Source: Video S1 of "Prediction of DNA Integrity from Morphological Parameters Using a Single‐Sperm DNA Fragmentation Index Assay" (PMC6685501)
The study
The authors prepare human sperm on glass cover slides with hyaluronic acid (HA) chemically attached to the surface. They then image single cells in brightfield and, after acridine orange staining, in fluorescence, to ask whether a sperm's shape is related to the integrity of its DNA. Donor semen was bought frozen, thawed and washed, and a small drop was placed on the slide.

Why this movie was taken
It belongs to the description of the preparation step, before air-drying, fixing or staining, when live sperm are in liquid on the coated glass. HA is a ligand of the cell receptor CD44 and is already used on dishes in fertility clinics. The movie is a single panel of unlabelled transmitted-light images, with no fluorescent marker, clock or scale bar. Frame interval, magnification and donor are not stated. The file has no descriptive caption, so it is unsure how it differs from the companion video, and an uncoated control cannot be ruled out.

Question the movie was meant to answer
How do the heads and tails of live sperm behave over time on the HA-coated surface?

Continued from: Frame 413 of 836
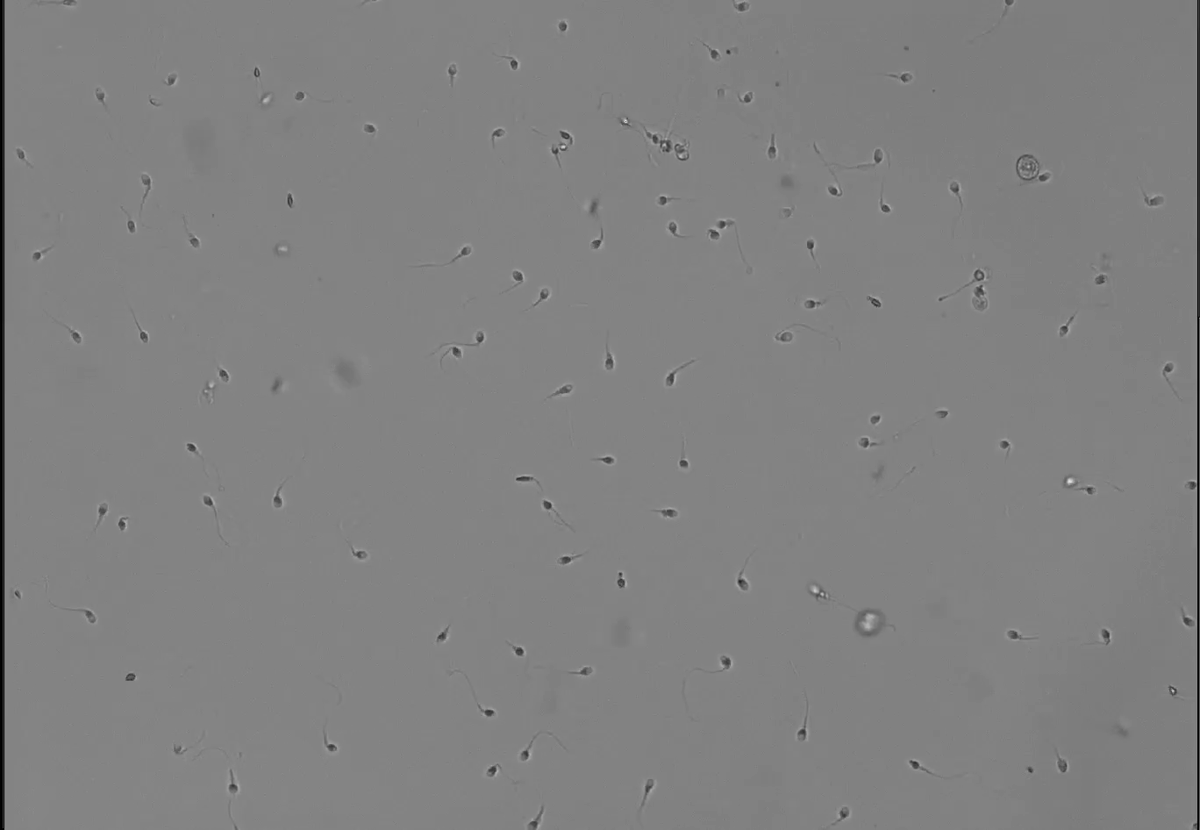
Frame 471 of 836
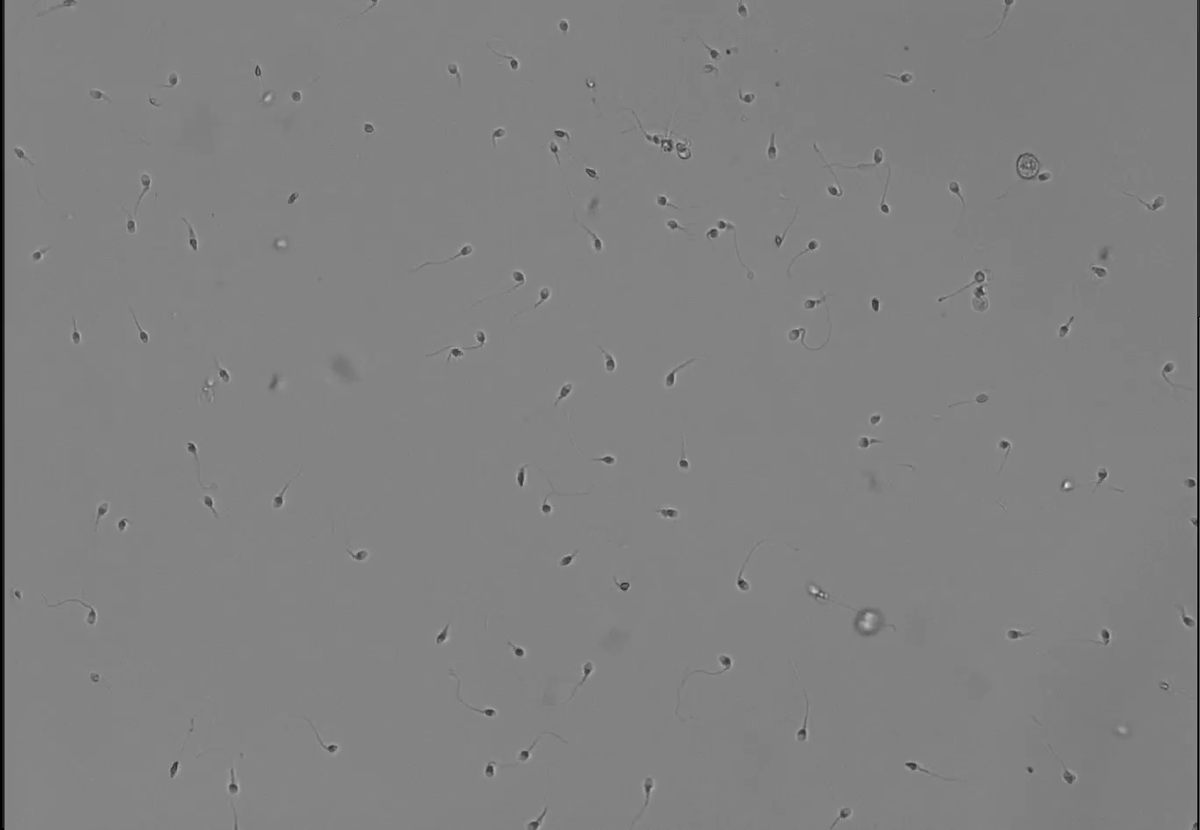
Most sperm are still held while beating, and several free cells move independently among them. One creeps three to four head lengths on from beside two held heads, and another swims about four to five head lengths away from the stuck clump. Both had approached from farther off in earlier frames, so they are passing swimmers rather than cells breaking loose. Above the U-tailed sperm, a blurred cell sharpens as it advances about two head lengths, tail trailing, so it has probably swum down toward the glass; whether it will be caught is not yet clear.

The traveller beyond the two held neighbours gains nearly four head lengths steadily while the lower-left creeper goes the opposite way, so it too remains free.

The U-tailed sperm folds its open flagellum back into a deep U as its head jumps about one head length, then keeps both. This coupling supports active bending against a slack tether. The tail-held cell still swings through focus, and low central neighbours redirect their tails around nearly fixed heads.

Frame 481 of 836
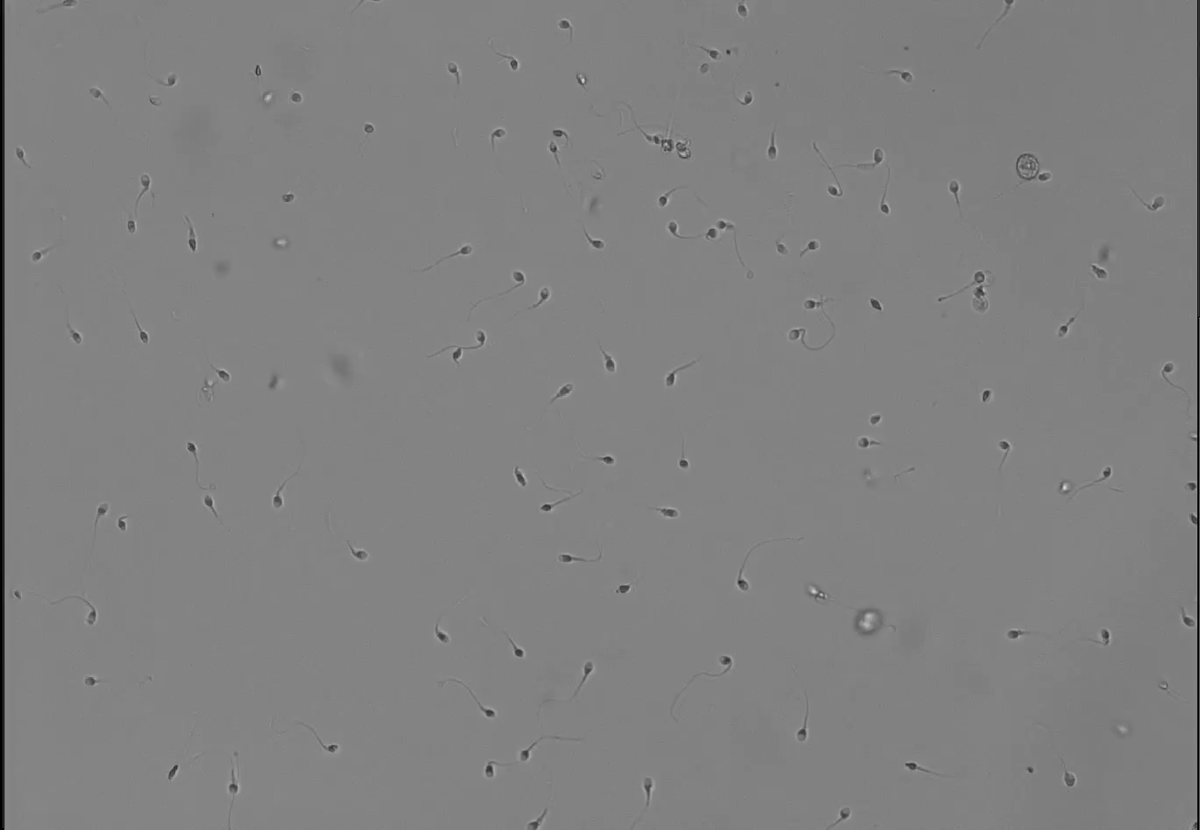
Most sperm stay held while their flagella keep bending, and even this short interval brings large turns around almost fixed heads. In the low central group, one sperm swings from upright to nearly horizontal, and its neighbour just below redirects its tail sideways. Such quick reorientation with little net travel fits active dynein-driven bending against a small, flexible contact.

The unheld traveller advances less than half a head length but turns its head from broad to narrow, so rolling continues during slow progress. The sperm leaving the stuck clump moves about one head length farther, its tail trailing behind, which supports self-propulsion. The cell that sharpened above the U-tailed sperm still shifts by nearly a head length and looks paler, so it is not visibly caught.

The U-tailed sperm keeps its deep bend, and the tail-held cell's head remains out of focus. Many tails look longer again, as at frame 241, probably from refreshed image detail rather than a shared slowing of the beat.

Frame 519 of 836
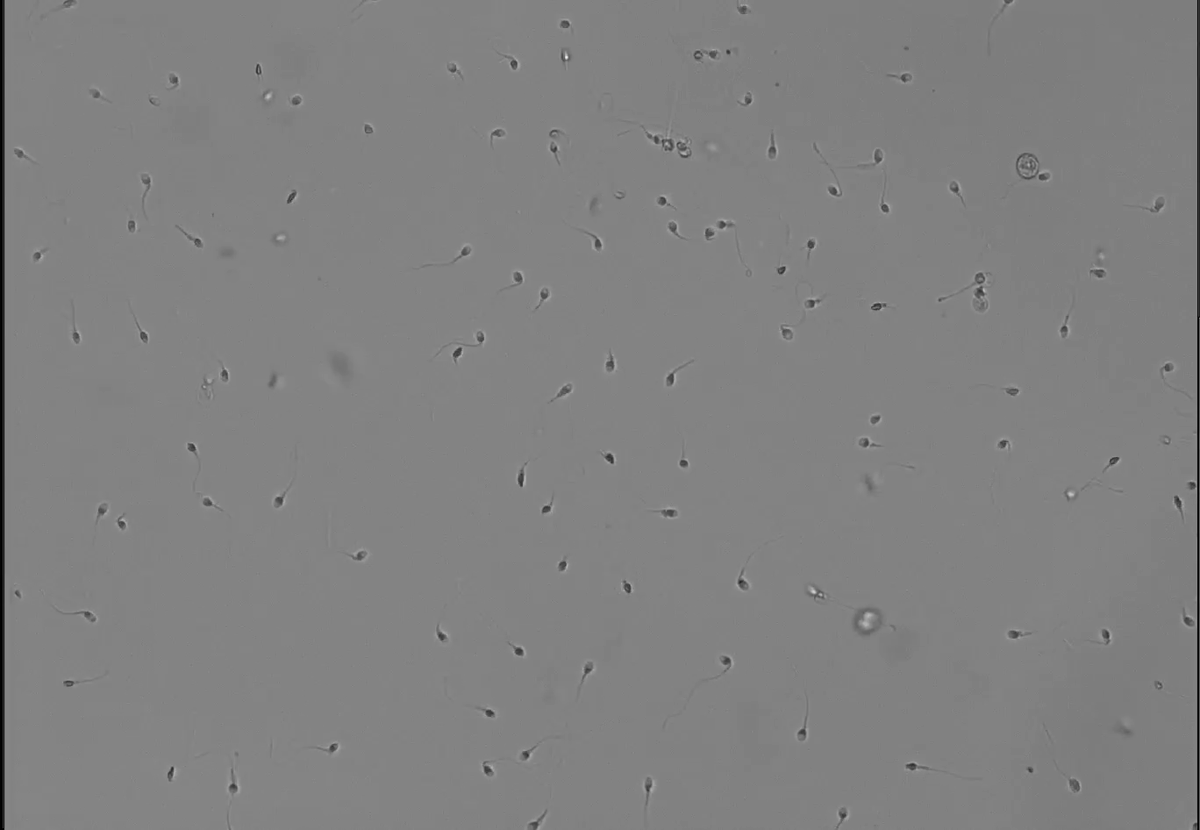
Most sperm remain held while still bending their flagella, and the unheld ones keep creeping independently. The traveller beyond the two held neighbours gains about two head lengths. It fades partway through, then sharpens with its tail trailing, so it probably swims slightly out of the focal plane and back. The lower-left creeper goes the opposite way at a similar pace, also tail-last, which favours propulsion over flow. The cell above the U-tailed sperm darkens but keeps advancing, nearly two head lengths, so coming into focus at the glass has not led to capture.

The U-tailed sperm opens its deep bend, then sweeps its flagellum upward with only a small head shift, again implying a working axoneme on a slack contact.

A second cell, to the right of the tail-held one, also seems anchored by its tail: its far end stays put while a bright, defocused head shifts late in the interval. If that bright body is a head rather than debris, tail adhesion is not a one-off, strengthening the case for nonspecific sticking alongside any HA binding.

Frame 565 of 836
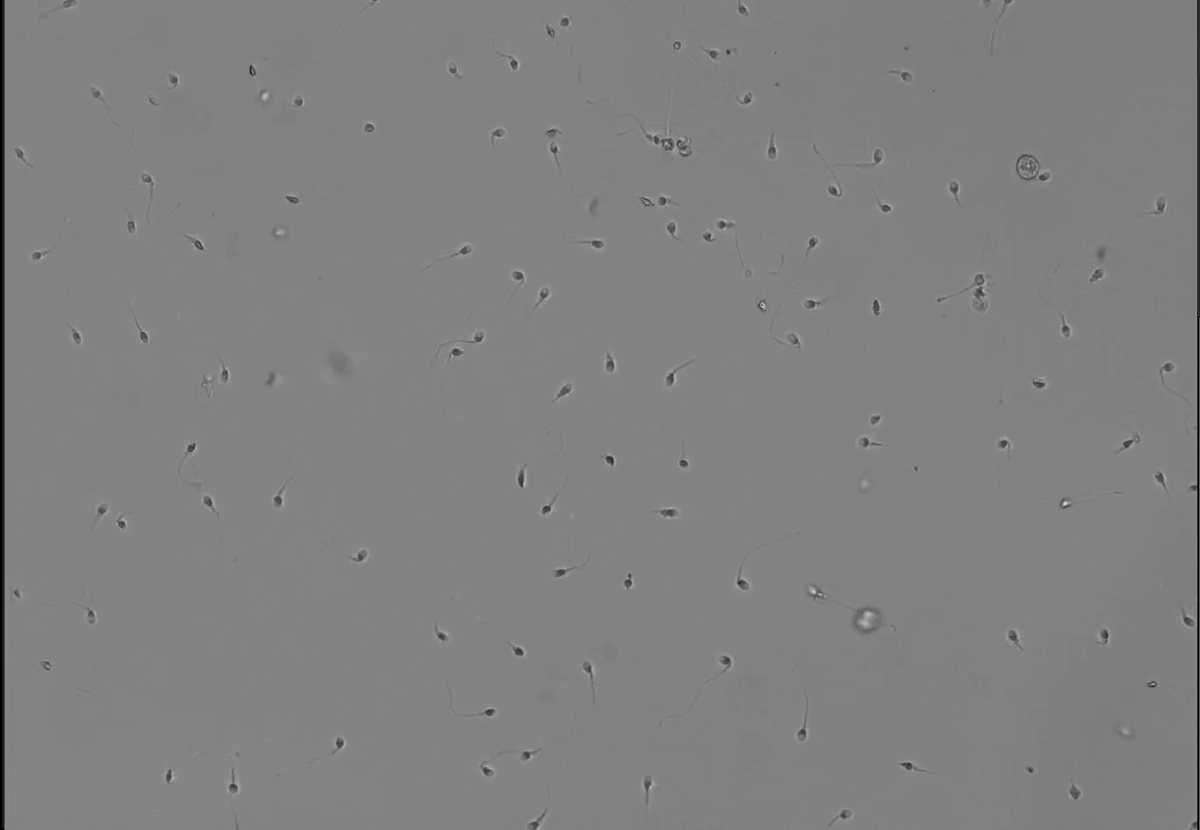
A second sperm now clearly looks anchored by its flagellum. To the right of the tail-held cell, the bright body settles toward the focal plane and resolves into a head, joined by a nearly straight tail to an end that has barely moved. My doubt that it was debris is thus largely answered, and head receptors cannot explain this hold either. The first tail-held cell's head swings briefly into sharper focus, then pales again around its fixed tip.

At the lower left edge of the central group, a sperm that has spun on one spot since the start begins to shift: its tail swings round behind it and its head moves most of a head length. Its tether may be slackening, though it has not left.

The cell above the U-tailed sperm creeps past it, nearly four head lengths in all, turning pale and ring-like but not captured. The U-tailed sperm opens its bend into a long curve, with under one head length of head shift, as expected of an active axoneme on a slack contact.

The main traveller and lower-left creeper each gain about two and a half head lengths in opposite directions, while most other heads remain held. Adhesion evidently differs in both site and strength.

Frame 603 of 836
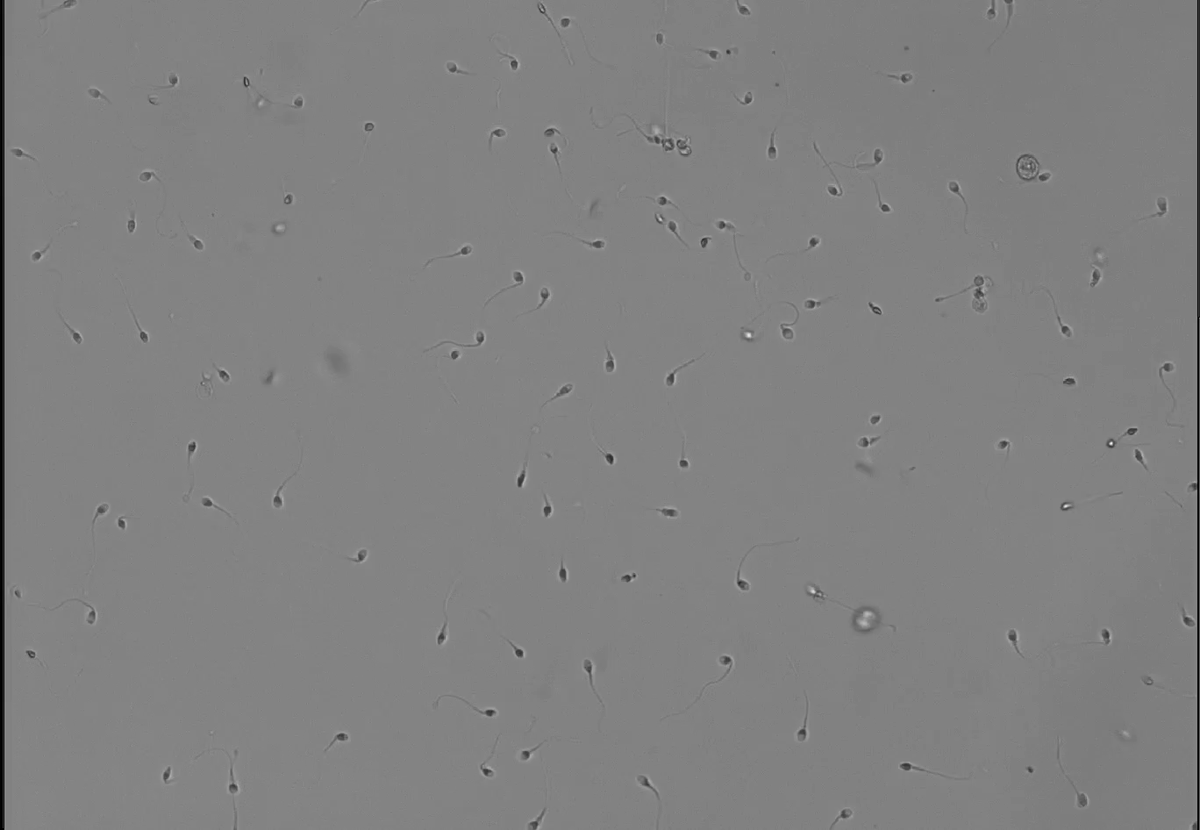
The sperm remain divided into cells that beat in place and cells that travel, but one held cell is loosening. The sperm at the lower left edge of the central group has now moved more than one head length from the spot it spun on, with its tail swung round behind it, then turns again near its new place. The one right of the U-tailed sperm turns repeatedly on its spot, and a low central neighbour flips between sideways and upright, so their contacts still allow rotation.

The U-tailed sperm folds its open flagellum early into an arch over its head and keeps it there, with only about half a head length of shift. Beside it, the pale traveller moves steadily another two to three head lengths, flickering between bright and dark, still uncaptured. The main traveller and lower-left creeper again separate, and a sperm that came in from the right edge advances nearly three head lengths, tail trailing. Such independent headings favour self-propulsion.

The first tail-held head swings from bright through a dark blur around its fixed tip. The second barely changes, its flagellum still straight, so it may be stiff or inactive, and earlier head movement could have been passive.

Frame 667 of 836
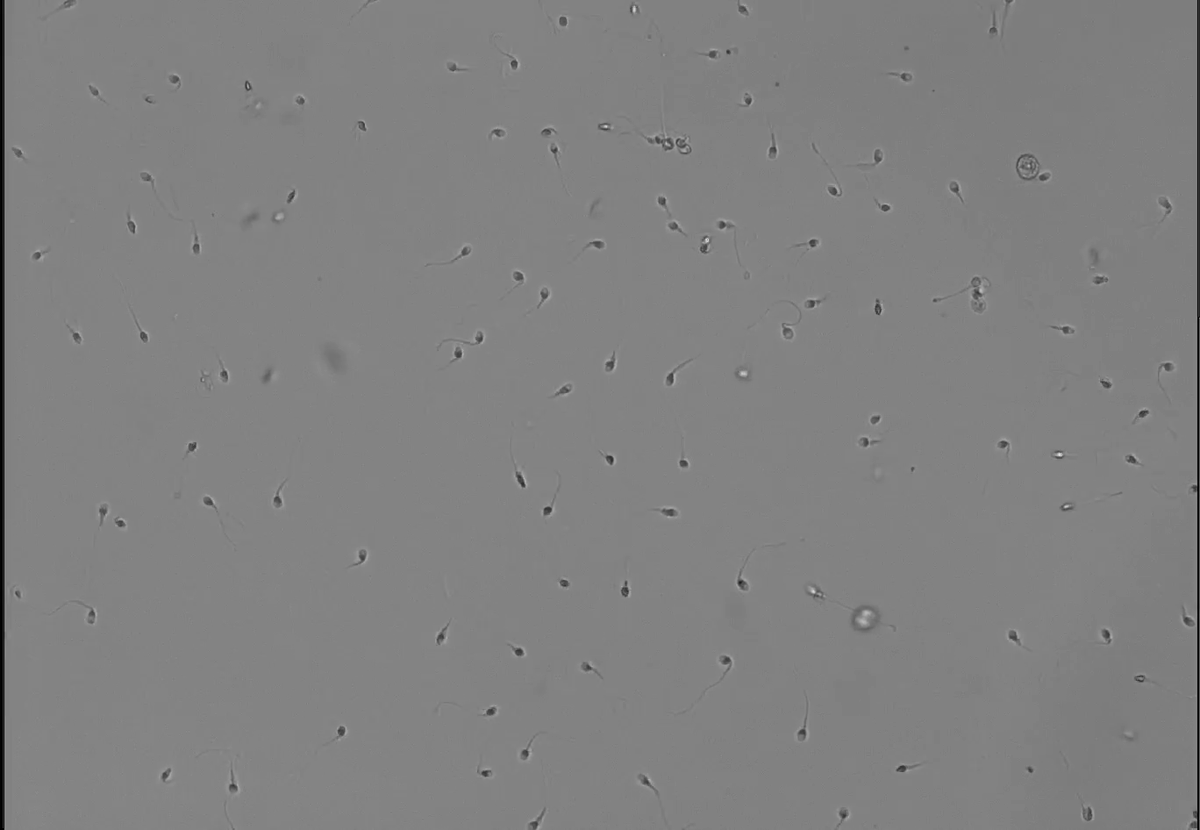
A free sperm becomes held. The cell that swam in from the right edge stops beside the crossing travellers: it moves less than one head length through the whole interval, while its head and tail continue to turn around its new place. Such a halt fits a new surface contact, whether to HA or to the glass.

Others keep threading past held cells. On the right side, the main traveller gains about three head lengths, while a bright-headed cell just below it goes the opposite way by about five, tail trailing. Both move steadily, and opposite headings this close together are hard to explain by drift.

Another bright-headed sperm moves four to five head lengths away from the stuck clump, so neither the clump nor the glass captures it. Whether it broke free or was passing is unclear. The pale traveller continues beyond the U-tailed sperm, still flickering bright and dark, probably by rolling.

The loosened sperm at the lower left edge of the central group shifts only half a head length. The U-tailed cell keeps its arch and head position, while its neighbour on the right keeps turning on the spot. The first tail-held head still shifts out of focus around its fixed tip. The second remains straight and nearly still, strengthening the view that it is inactive. The lower-left creeper is no longer visible, having probably crossed the field edge.

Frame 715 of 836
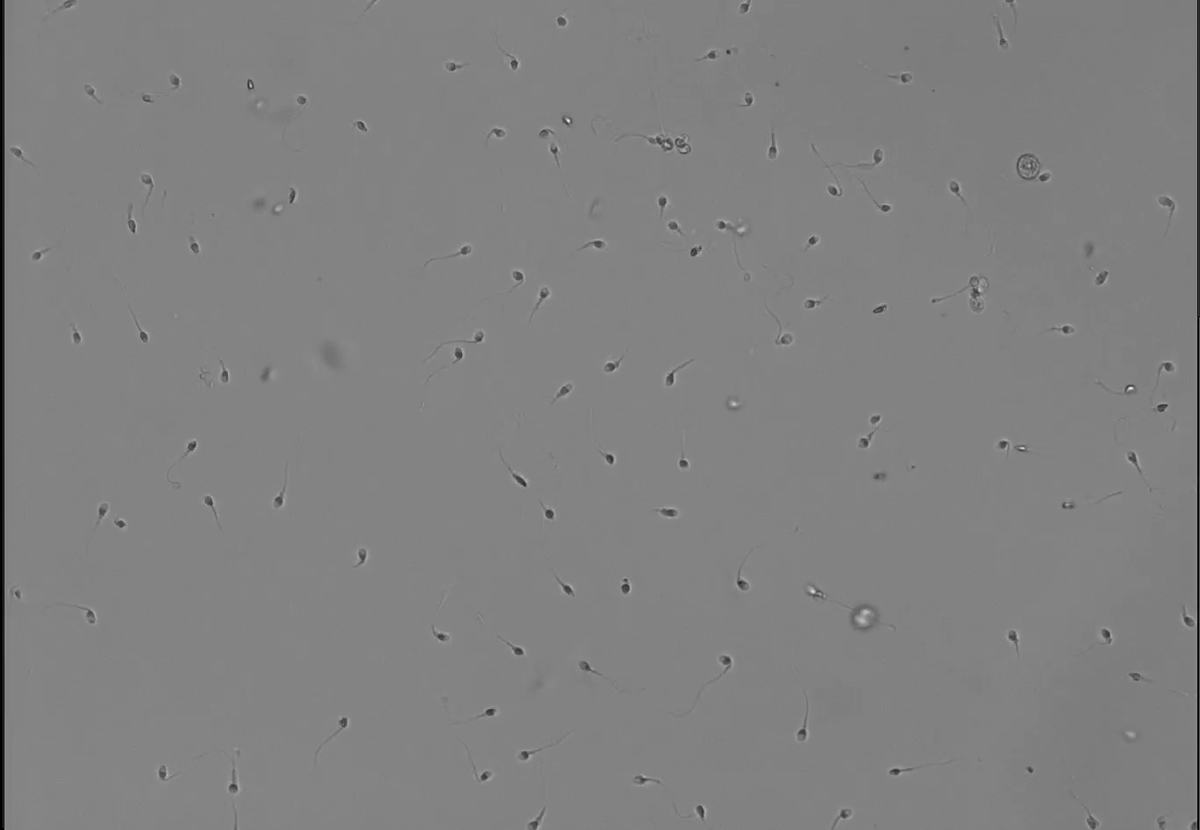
One long-held sperm is now moving off. At the lower left edge of the central group, the cell that spun on one spot for more than half the movie has reached over two head lengths from it, with its tail trailing behind the leading head. Detaching while its flagellum still beats fits a reversible tether; in mouse sperm, loose attachment at the base of the head is known to release spontaneously (PMC4354980). Conversely, the sperm that stopped at the right side stays put.

Most others still beat without leaving the glass. The U-tailed sperm raises its arch into a tall, narrow loop, then opens it midway into a long, shallow curve with about half a head length of head shift, so its axoneme can probably still bend both ways. Its neighbour on the right keeps turning on the spot.

Above it, two overlapping sperm separate: one stays while the other, now bright and defocused, moves off by about three head lengths. The moving one had been travelling across the field before it met the other, so this is a crossing.

The main traveller and the bright-headed cell keep diverging, each by two to three head lengths with tails trailing. The bright-headed one has almost reached a held sperm and is not yet visibly caught.

The first tail-held head darkens toward focus around its fixed tip. The second keeps its straight flagellum while its head alternates bright and dark, so it may rock slightly, which weakens my view that it is inactive.

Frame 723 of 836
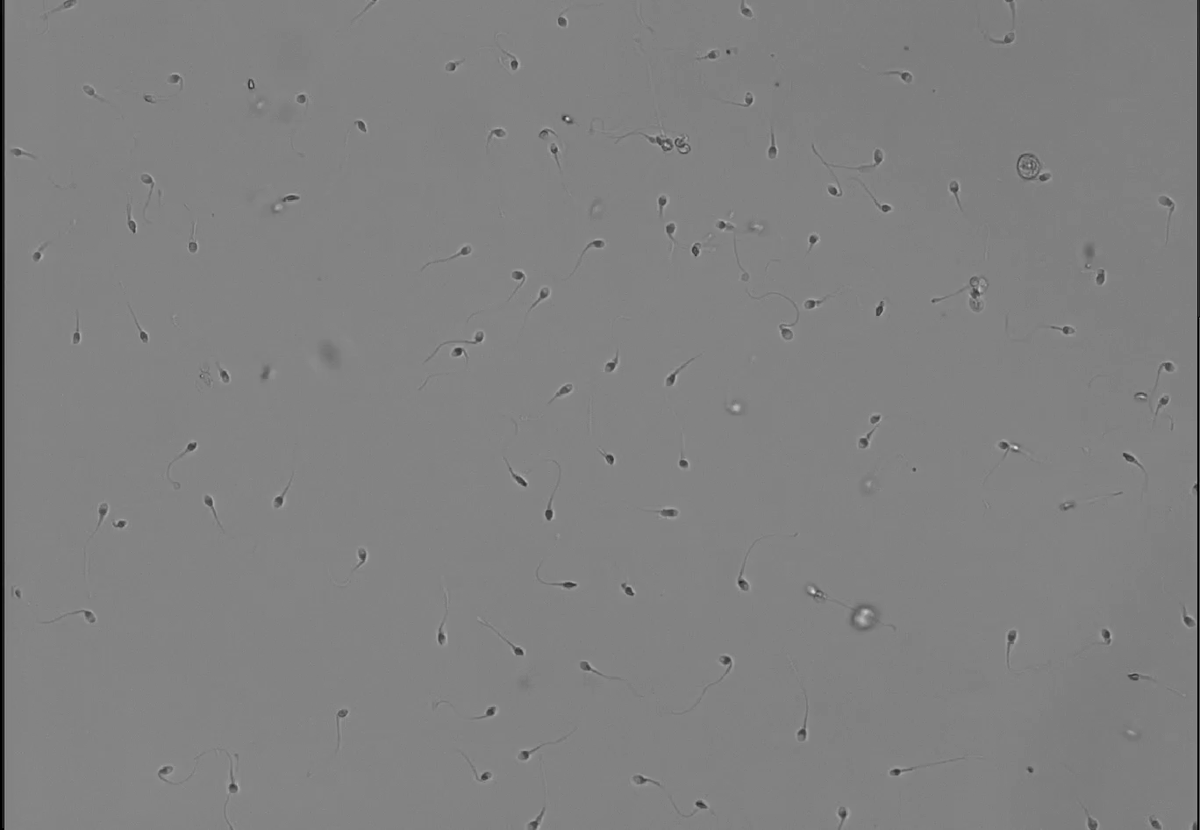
The sperm around the glass are still mostly held and still driving their flagella. Even this short interval brings large turns around nearly fixed heads, as expected of active bending on flexible contacts. A low central sperm swings from oblique to almost horizontal and curls its tail upward. The cell right of the U-tailed sperm turns from horizontal to upright on its spot. The U-tailed flagellum itself now bows to the opposite side with barely any head shift, strengthening the case that its axoneme bends both ways.

The sperm that came loose at the lower left edge of the central group moves nearly another head length, tail trailing, so it is now travelling rather than pivoting. The main traveller advances about one head length, turning from bright to darker. The bright-headed sperm comes up against the held cell in its path without visibly displacing it; capture cannot yet be judged. The cell leaving the overlapping pair moves more than a head length farther and fades.

The first tail-held head blurs pale around its fixed tip; the second stays straight. Tails again look longer across the field, most likely refreshed image detail.

